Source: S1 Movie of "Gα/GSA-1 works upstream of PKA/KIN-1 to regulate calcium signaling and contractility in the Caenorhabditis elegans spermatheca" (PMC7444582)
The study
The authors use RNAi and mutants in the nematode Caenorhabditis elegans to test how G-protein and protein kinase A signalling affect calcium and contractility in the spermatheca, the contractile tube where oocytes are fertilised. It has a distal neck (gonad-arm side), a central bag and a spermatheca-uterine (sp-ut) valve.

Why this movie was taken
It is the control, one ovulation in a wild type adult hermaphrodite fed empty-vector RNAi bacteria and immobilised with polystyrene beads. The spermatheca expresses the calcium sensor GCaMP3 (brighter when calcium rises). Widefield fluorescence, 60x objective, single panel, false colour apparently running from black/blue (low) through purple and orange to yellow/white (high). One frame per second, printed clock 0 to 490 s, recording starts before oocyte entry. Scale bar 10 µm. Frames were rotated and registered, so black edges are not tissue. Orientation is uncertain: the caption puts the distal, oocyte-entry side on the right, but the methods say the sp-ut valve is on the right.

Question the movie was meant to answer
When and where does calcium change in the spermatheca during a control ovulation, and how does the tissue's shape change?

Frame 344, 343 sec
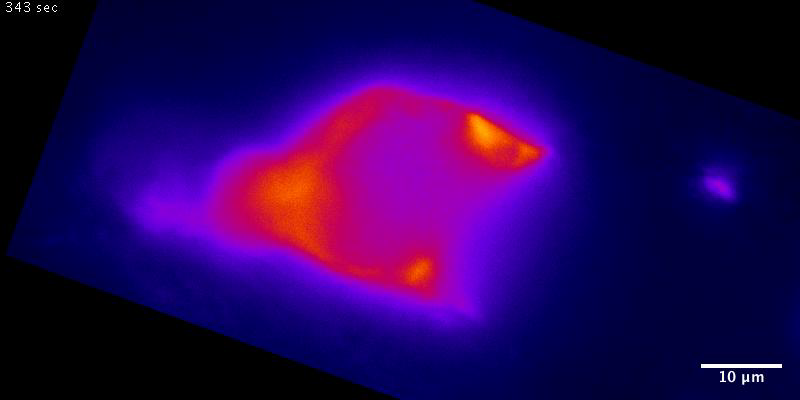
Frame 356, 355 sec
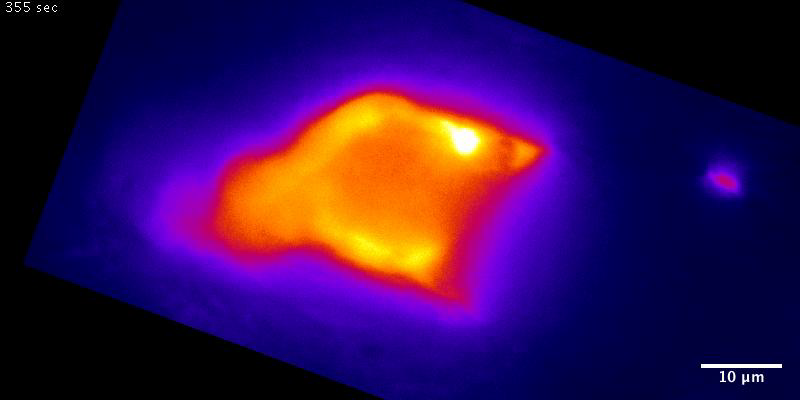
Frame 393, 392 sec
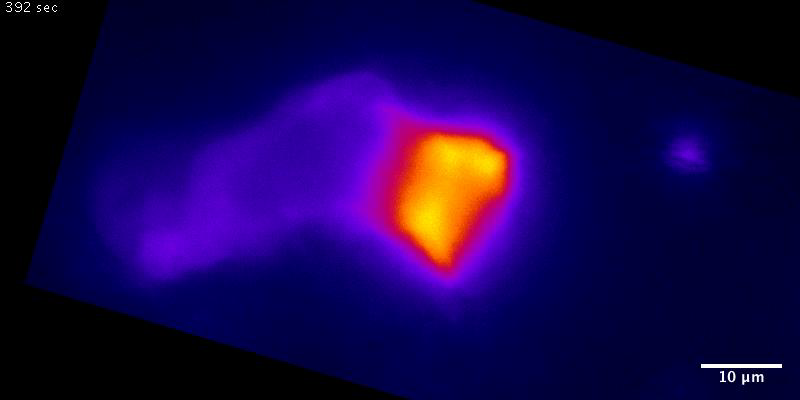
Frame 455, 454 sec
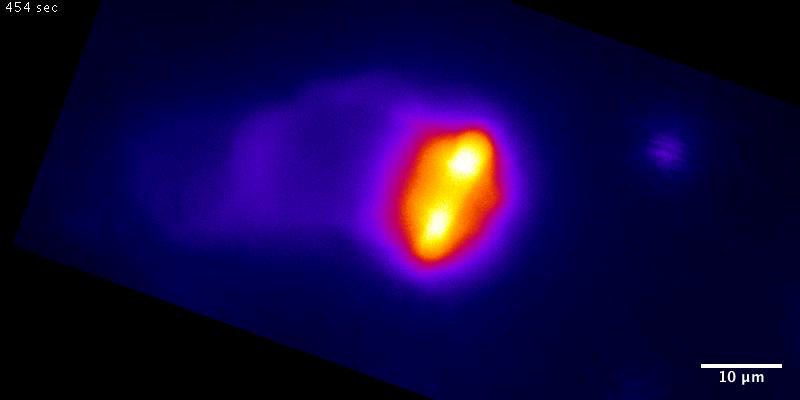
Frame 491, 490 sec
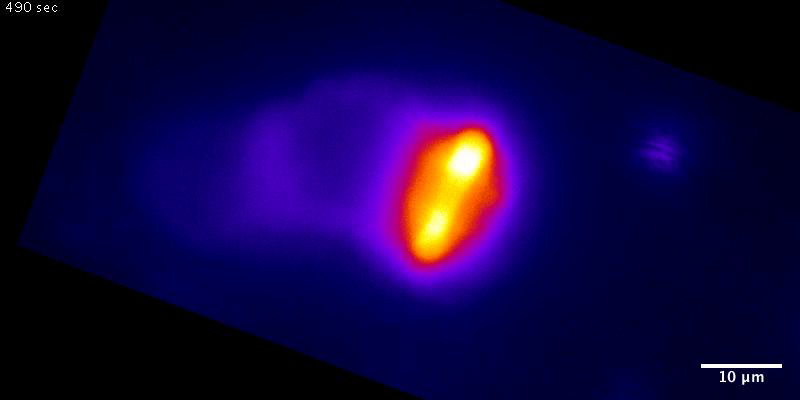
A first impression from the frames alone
A sharp, lasting divide forms between a calcium-high proximal bag and a quiet distal bag. Seen: after about 392 s a compact proximal mass stays near the top of the display for almost 100 s with no pulses, while adjoining distal tissue stays near resting signal. Both zones had surged together shortly before. Established: calcium and IP3 can pass between coupled cells, so a steep stable step needs explaining. Inference: local differences in IP3 production, uptake, coupling or remaining stretch could create a bistable high state, perhaps a tonic closure that stops the embryo slipping back. Gathered tissue raises widefield signal, so the true calcium step is uncertain.

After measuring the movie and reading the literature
Outlet end stays calcium-bright after the embryo leaves
In one recorded worm, after the fertilisation chamber pushed out its embryo, the exit end drew into a small mass that stayed steadily bright on a calcium reporter for about 100 seconds while the rest went quiet, probably because the exit valve and its neighbouring cells were closing.

What cannot be tested comes first: there is no calcium-insensitive marker, no valve marker, no longer recording, and 0 of the 4 other movies include an exit. What follows is measured in one ovulation of one animal.

The observation holds. After expulsion the outlet end becomes a compact bright mass while the rest of the bag falls dark. Distal signal drops from 129 at 368 s to 36 at 400 s and stays there; proximal peaks dip to about 205, climb again and hold near 250 to the end. Neither side pulses: variation is about 1%, against 5-12% for the pulses before exit. Clipping is slight and no frames repeat.

Two parts of the wording fail. The divide is not new at 368 s: at 320-328 s the lips of the open outlet already stood above the distal bag. Nor is it shown to be sharp: the edge facing the bag is about as wide as the edge facing the uterus, where there is no spermathecal tissue, and it moves 1.6 um.

The mass has a readable origin. Two bright lips of the outlet approach from 24 to 10 um between 310 and 384 s and end as two poles across the tube, as a closing ring would look from the side, and like the valve in the gsa-1(RNAi) movie. It is larger than the valve's own entry flash, so I infer valve plus neighbouring bag cells. Bunching of tissue contributes. It probably does not suffice: the mass emits 2.1-2.2 million units, against 1.23 million for the whole resting spermatheca and 1.75 million for the whole resting frame. The strictest margin is only 1.2-fold, and the undilated mass falls below the frame total, so raised calcium is likely, not proven.

The behaviour looks ordinary. This movie's kymogram appears in S4A, with the band running to the end, and at least five other of the 17 control panels show a narrow band after exit; the remaining 11 were too brief, dim or short to score. The passages I read do not discuss it. Kovacevic 2013 reported that the last calcium pulse accompanies valve constriction after exit; Bai 2020 describes a return to basal level. Some GSA-1(GF) exits keep pulsing instead. Bouffard 2019 could not be opened. What is left is the duration, about 100 s without pulses in this animal.

Bistability, IP3, coupling and a role in stopping slip-back are untested; a closing contraction or a slowly fading last surge suffices. The idea that the outlet ends in a state like that of GSA-1 or KIN-1 loss rests on resemblance only.

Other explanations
1. Tissue gathering and widefield overlap alone (about 12%; a likely contributor in any case). For: the peak rises 392-420 s as the mass narrows while its integral changes about 10%. Against: the integral comparison above, with its modest margin. Kovacevic's fln-1p::GFP control does not change during entry or transit, but is not stated to cover this phase.
2. Slow decay of the last surge, longer in proximal cells (about 50%; overlaps the best explanation and is not exclusive). For: Fig 1F and Fig 3A whole-field traces drift down after exit; total here drifts 4.25 to 3.87 million. Against: the proximal peak re-rises after 390 s, although narrowing could do that.
3. Bistable state with an uncoupled border (about 8%). For: no pulses, high contrast. Against: edge no steeper than the tissue-free side, and it moves; only about 100 s seen.
4. Display artefact (about 3%). Against: no repeats, little clipping, both zones share one frame.
5. Outlier or torn outlet (about 7%). For: two bright objects leave at 314-328 s, unidentified. Against: bands in at least 5 other control panels.

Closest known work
Nearest: PMC3650001 (Kovacevic 2013), opened by passages, a check. 'The final pulse of calcium coincides with constriction of the sp-ut valve following embryo exit'; a movie legend says the valve constricts in response to calcium release. Same: calcium at the outlet after exit, tied to closure. Left over: about 100 s without pulses in this one animal, and the distal/proximal contrast.
PMC7340503 (Bai 2020, pezo-1), opened by passages, a check: GCaMP3 'decreased to basal intensity after the fertilized oocyte was expelled'; no timing for the outlet in those passages. This runs against a permanent state.
PMC7444582 (source), opened: plots the band; sustained outlet calcium in gsa-1/kin-1 loss.
PMC11518831, opened by passages, a check: tension and exit mechanics; no post-exit calcium found.
PMC6589790 (Bouffard 2019): not available, a gap. PMC12645292 (2025): abstract only.

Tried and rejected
Pulsing in the plateau: none (CV 1%), though the measure finds pre-exit pulses. Sharp step at a cell border: not distinguishable from blur and mass profile. Gathering as sole cause: disfavoured, not excluded. Splice or heavy clipping: not found. Divide arising only at 368 s: rejected, the lips were already brighter at 320-328 s. Brightness comparison between movies: not attempted, scaling unknown; S3 colour inversion is poor (residual 7-15), so only its shape is used.

